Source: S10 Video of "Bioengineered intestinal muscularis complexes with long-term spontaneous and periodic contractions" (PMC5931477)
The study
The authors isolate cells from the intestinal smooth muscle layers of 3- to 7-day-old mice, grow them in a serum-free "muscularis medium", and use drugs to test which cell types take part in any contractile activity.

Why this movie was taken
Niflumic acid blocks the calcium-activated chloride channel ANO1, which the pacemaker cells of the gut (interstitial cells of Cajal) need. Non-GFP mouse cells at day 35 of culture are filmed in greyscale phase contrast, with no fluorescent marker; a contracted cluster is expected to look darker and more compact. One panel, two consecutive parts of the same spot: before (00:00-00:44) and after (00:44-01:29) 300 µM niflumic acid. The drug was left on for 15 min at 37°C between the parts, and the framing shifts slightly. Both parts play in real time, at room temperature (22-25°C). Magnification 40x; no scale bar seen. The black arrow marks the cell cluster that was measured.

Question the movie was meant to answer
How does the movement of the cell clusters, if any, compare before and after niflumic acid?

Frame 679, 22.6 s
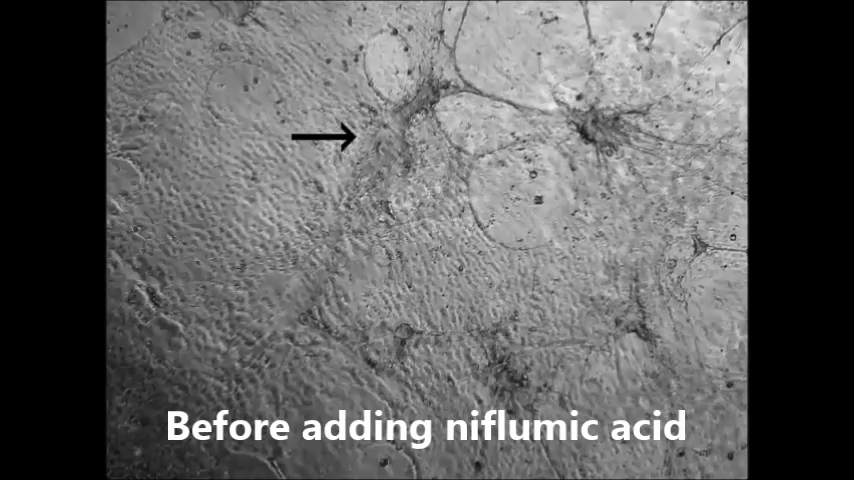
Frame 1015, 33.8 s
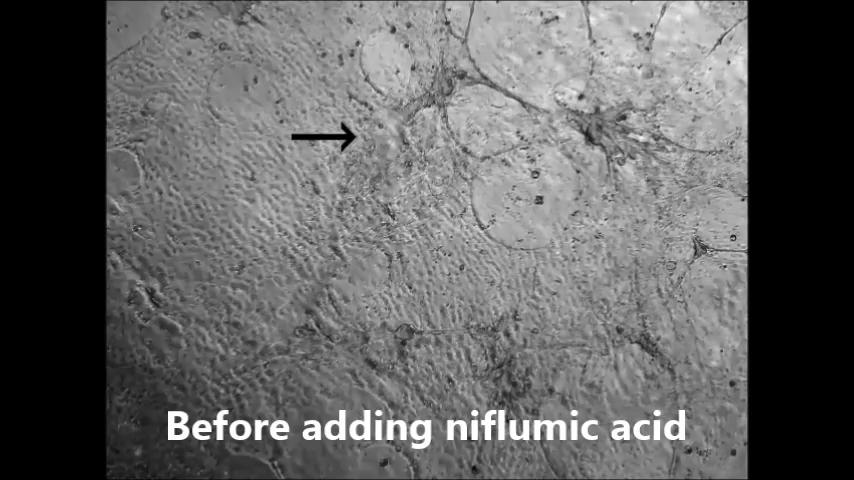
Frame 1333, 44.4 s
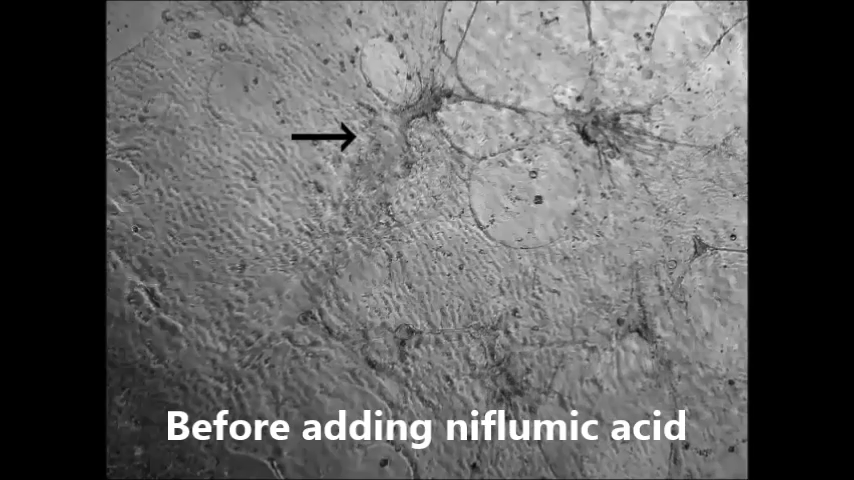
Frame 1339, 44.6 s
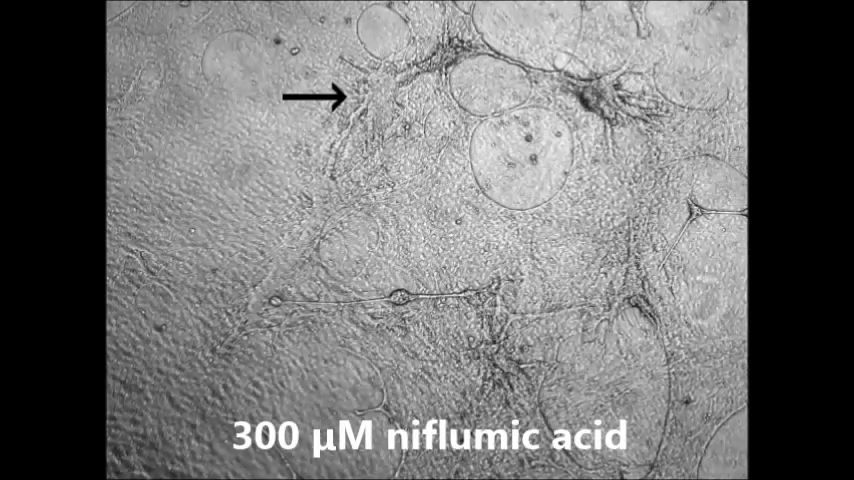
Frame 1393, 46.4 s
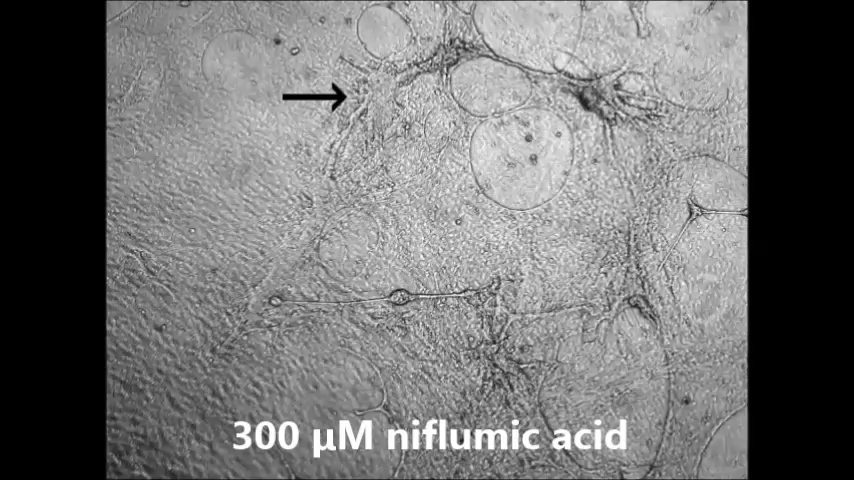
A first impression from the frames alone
The cluster fails one beat, yet the radiating node fires normally and the rhythm is not reset. Seen: near 32 s the neighbouring node is scarcely drawn in and the cluster shifts without shrinking, while the radiating node gathers as usual and the next beat comes on time near 34.3 s. Inference: if the cluster itself were the pacemaker, failure there should delay or abolish the follower's beat. The pacemaker is therefore probably outside the contracting part of the cluster, for example in non-contractile ICC nearby, or pacemaker cells fired but the local muscle failed to respond. The cluster's usual lead would then reflect a short path from the source rather than being the source.

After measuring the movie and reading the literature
One beat reaches half the strand late
In one of 18 beats of a cultured sheet of mouse gut muscle, the upper part of the marked strand contracted on time but weakly, while its lower part moved about 0.6 s later than usual, and the rest of the network kept its rhythm.

What could not be tested comes first: the movie shows motion, not excitation, and contains one event.

Day-35 mouse gut-muscle cultures form strands and nodes that contract together about every 2.4 s. The first reader saw the marked cluster fail near 32 s while a radiating node fired normally, and inferred a pacemaker outside the cluster.

The odd beat is real, 1 of 18. Flow, tracking and a kymograph show it and no frames are frozen. The radiating spoke is within its normal range, and upper intervals are 2.25-2.44 s on both sides of the beat. But the largest fault is not in the upper cluster. The lower-left limb of the same strand is stretched and then moves weakly, 0.92 s after the upper cluster instead of 0.08-0.44 s; a second template set gives 0.85 s. The whole strand shortens 3.1% against 5.8±0.6%. The bottom node is about 0.3 s late.

The first reader is partly right. The upper cluster shortens least of all 18 beats, though barely (4.1% against 4.5-6.9%); flow convergence in the cluster is about half, and the neighbouring node moves least. Weak, however, is not absent. The cluster shortens on time, and the published intensity trace of the measured region dips almost normally.

The pacemaker inference therefore loses its premise: no follower was seen to fire without the cluster. The beat does not place the source inside the cluster either. The cluster precedes the spoke in 18 of 18 beats, but by 0.12 s in this one, less than a sampling interval, and the node is not separable from it.

The best reading is a one-beat delay or near-block of spread towards the lower-left. Delays to that limb and the bottom node were longer in later beats (rho 0.75 and 0.84), but flat in the last six beats beforehand and still raised for two afterwards. I therefore drop my earlier suggestion of a progressive block that resets. Muscle that failed to respond, or passive pull from the bottom node, is not excluded.

Related drop-out occurs in S9, where the field centre is below half amplitude in 4 of 21 beats while the arrowed cluster continues; it is absent from one S14 culture (16 beats) and S12 (15 beats). Three other recordings could not be judged.

Fig 4C contains this beat as a slightly shallow dip and a high rebound, without comment in the passages read. In intact mouse intestine, waves that end locally at weakly coupled points are known as dislocations. What remains new is one such-looking beat in a culture.

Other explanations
(a) First reader: cluster fails, so pacemaker lies outside it (about 10%). For: cluster shortening is weakest of 18 and flow convergence about half. Against: it still shortened on time and no follower fired without it.
(b) Excitation reached the lower limb on time but the muscle did not respond; later motion is passive pull from the bottom node (about 20%). For: late motion (32.6-33 s) coincides with bottom-node shortening. Against: the bottom node itself is late.
(c) Mechanical: weak upper pull or changed load (about 7%). Against: weak node beats near 17.6 s (10.9%) did not cause lower failure.
(d) Tracking, focus or codec artefact (under 3%). Against: two template sets, flow and kymograph agree on the L2 event.
(e) Phase slip of a weakly entrained local oscillator: cannot be separated from delayed spread with one event.

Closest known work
Nearest, opened: PMC7494877, whole mouse small intestine: at weakly coupled points every few waves terminates (dislocation), local amplitude is lowest there, and phase difference grows slowly then jumps. Same: local failure with upstream rhythm intact, larger delays beforehand. Differs: there repeated at a frequency step in intact gut; here one late weak beat in a culture, no frequency step measured, and no growth of delay in the last six beats.
Opened: PMC4740389, coupled-oscillator model producing dislocations at low coupling.
Opened: PMC12373395, chick gut contractile organoid; synchrony and ICC-to-SMC lag; no regional beat failure in the passages read.
Search result only, not opened: PMC5775268 (review of slow-wave abnormalities), PMC4452796 (unstable heart-cell monolayers).
Left as new: only that a beat of this sort is seen in a rebuilt mouse gut-muscle culture.

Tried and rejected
A Wenckebach-like sequence: rejected, as delay is flat over the last six beats and stays raised for two beats after. A premature beat: upper intervals into it were 2.25-2.39 s; the preceding node interval was slightly long (2.67 s), so a small timing irregularity remains possible. A patch that locked onto the printed arrow was discarded. Cluster mean intensity in my box was a poor signal. Automatic segment onsets gave zeros and outliers; early-template shortening values are noisy late in the record, including implausible values of 25-51%, so late-template values are used for lengths. S13 was unusable.

